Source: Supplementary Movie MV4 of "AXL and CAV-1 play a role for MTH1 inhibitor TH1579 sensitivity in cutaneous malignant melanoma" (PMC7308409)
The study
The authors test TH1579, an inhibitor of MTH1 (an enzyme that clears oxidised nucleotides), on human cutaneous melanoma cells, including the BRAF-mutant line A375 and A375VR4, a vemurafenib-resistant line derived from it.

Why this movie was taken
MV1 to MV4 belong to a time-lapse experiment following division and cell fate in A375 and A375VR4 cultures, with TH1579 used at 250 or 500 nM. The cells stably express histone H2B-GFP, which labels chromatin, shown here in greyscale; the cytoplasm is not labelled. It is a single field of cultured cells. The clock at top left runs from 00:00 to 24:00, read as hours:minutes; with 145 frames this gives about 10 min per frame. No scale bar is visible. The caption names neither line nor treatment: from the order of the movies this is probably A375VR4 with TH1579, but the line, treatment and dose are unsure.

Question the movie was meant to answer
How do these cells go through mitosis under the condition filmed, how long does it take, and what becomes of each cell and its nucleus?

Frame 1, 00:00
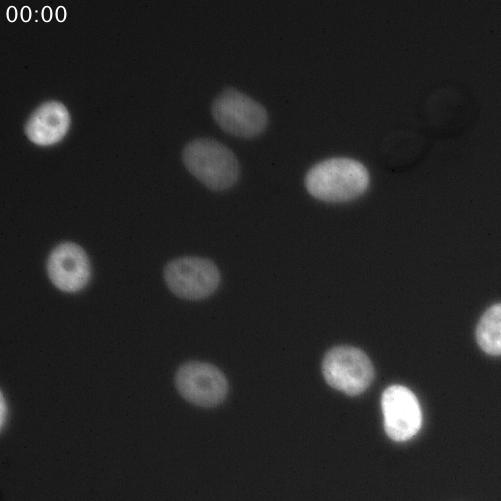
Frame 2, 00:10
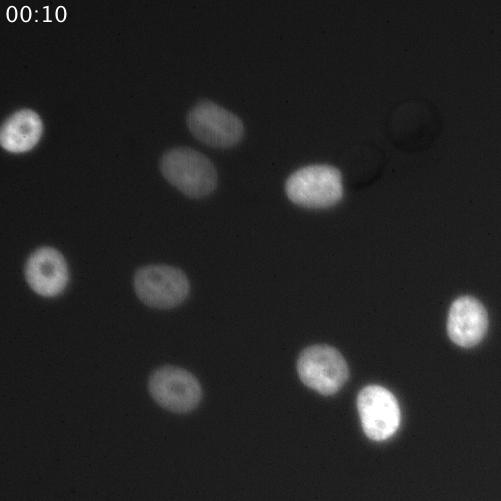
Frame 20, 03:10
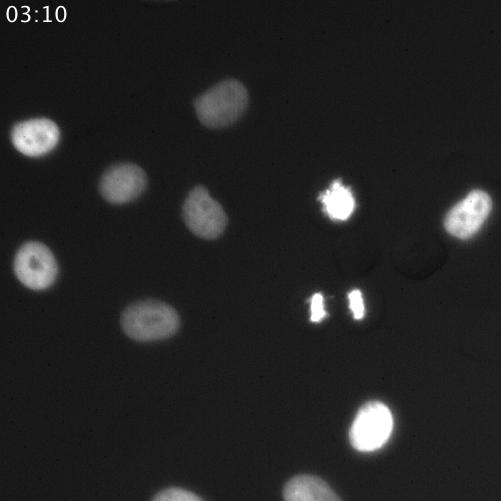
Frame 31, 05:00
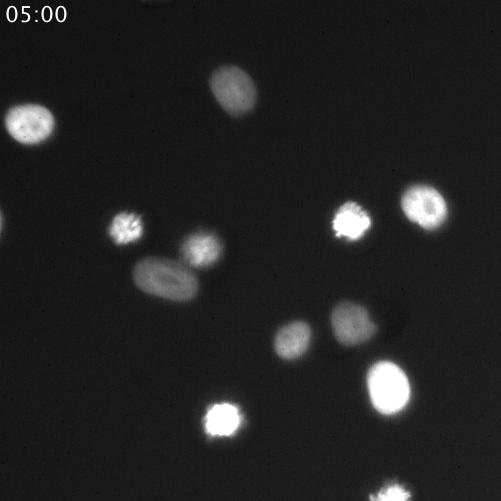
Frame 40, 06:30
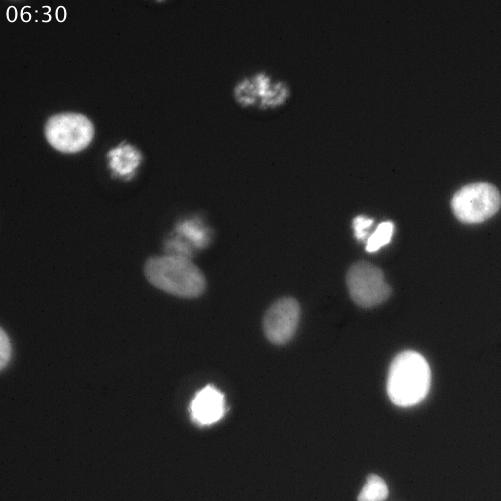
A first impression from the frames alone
Mitotic fate may run in families: one dim pair both escaped very long arrests, the other dim pair both died. Seen: following the four dim nuclei from 00:00, the adjacent upper pair became the two cells that survived about 10 and 11.5 hours of arrest and reached anaphase (13:40, 17:00). The lower pair became the blurred and central cells, which both collapsed between about 10:40 and 12:00. Inference: matching dimness and closeness suggest sister pairs, perhaps one small clone, so an inherited level of a survival or cyclin B1 degradation factor could set who outlasts the arrest. The notes treat fate as varying cell by cell and do not link it to kinship. Caveats: two pairs only, sisterhood was not witnessed, and the lower pair also lay in contact when they died, so a shared neighbourhood could explain their concordance.

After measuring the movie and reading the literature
Paired cell fates: real but no kinship evidence
In drug-treated melanoma cells, two neighbouring dim cells got through a long mitotic arrest and two other dim cells died in it, but nobody saw them born as sisters, and matching fates in only two such pairs are well within chance.

The test that matters cannot be run here: none of the four cells was seen being born, and the only sisters born in MV4 have no resolved fates by 24:00. What can be tested, agreement between neighbours, is not significant.

The tracks themselves are right. The uppermost cell (T) enters mitosis at 05:20 and reaches anaphase at 17:00; the upper-left cell (U) enters at 03:50 and reaches anaphase at 13:40. The blurred cell (M) enters at 04:20 and fragments at about 12:00; the central cell (L) enters at 07:20 and collapses at 10:40. M and L overlap for about an hour, but both die, so a swap would not change the pair's outcome. Fate agrees in 2 of 2 nominated pairs.

Kinship does not follow. With two survivors and two deaths, one pairing in three agrees. Over six resolved interior cells, 2 of 2 mutual-neighbour pairs agree (p = 0.20); a seventh cell dying at the edge makes it 2 of 3 (p = 0.43). T and U are close and similar in H2B signal, and could be sisters. M is almost as near U (116 px) as L (107 px), and differs from them almost equally in brightness. U and M enter mitosis 30 min apart yet have opposite fates; M and L enter 3 h apart. In untreated movies one witnessed sister pair divided 70 min apart and four presumed pairs 10-40 min apart; the drug may stretch this. Two brighter cells, matched to 3% and entering in the same frame, also split: one divided in about 40 min, the other died after about 7 h. They are not proven sisters either. M and L arrested for 7 h 40 and 3 h 20, unlike a shared timer (inference).

Some evidence favours kinship: in MV2 one touching pair entered within about 40 min and both collapsed around the same time, though a second pair had unequal arrests. MV2 cannot test fate: among 8 ends, 6 are clear deaths, 2 unclear, none a clear survivor.

The paper plots individual fates and durations in Fig. 2h and 2j without lineage. Sister concordance is already shown for cisplatin (PMC6299096). Seen here: times and fates of four cells. Untested: kinship and any inherited survival or cyclin B1 factor. I judge chance about 70% and kinship about 20% likely.

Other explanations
1. Kinship (inherited state). About 20%. For: T-U contact and H2B match; the one MV2 touching pair with similar arrests; sister correlations known under cisplatin. Against: M-L 107 px apart, 12% different, enter 3 h apart, arrest 3 h 20 against 7 h 40; 0 births seen. My guess: T/U sisters about 50%, M/L about 15%.
2. Shared neighbourhood or contact. About 5%. For: M and L overlap at f42-49 and are adjacent after death. Against: L collapses at f65 while separated from M; T and U were far apart before their exits.
3. Time of mitotic entry or drug exposure. About 3%. Against: U and M 30 min apart, opposite fates; two bright cells in the same frame, opposite fates.
4. Tracking error: about 2%; the only ambiguous overlap is between two cells that both die.

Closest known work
PMC6299096 (opened by keyword), nearest: colon cancer cells under cisplatin; sister times to death correlate (rho about 0.64, 93 pairs), sister inter-mitotic times rho 0.73 (80 pairs), unrelated cells at similar distances are less alike. Same: the proposed idea, with proper controls. Left as new: only whether it extends to fate in TH1579 mitotic arrest, which this movie does not show.
PMC3006339 (opened by keyword; abstract): death and slippage in mitotic arrest compete independently and stochastically. No sister or lineage text found.
PMC4868679 (opened by keyword; abstract): Mcl-1 dynamics and death in mitosis; no sister analysis found.
PMC12832742 (opened by keyword): heterogeneous fates under KSP inhibition; no sister analysis found.
PMC12469175, PMC6303304 (not opened; a check listing only): inheritable states and sister correlations under drug.

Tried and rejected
H2B signal as a clone marker: tracked MV3 pairs 2-16% apart, overlapping with non-sisters. MV2 as a fate replicate: no clear survivor among 8. Witnessed MV4 sisters: unresolved at 24:00. M/L swap at f42-49: not favoured. Neighbour shuffle test: p = 0.20-0.43, too few cells to rule kinship in or out. The upper bright MV3 sister pair was dropped because one leaves the field. Automated MV3 links through mitoses or touching nuclei were checked by eye or not used. The first draft gave MV2 as about 8 of 8 deaths; finer sampling supports 6 clear and 2 unclear.

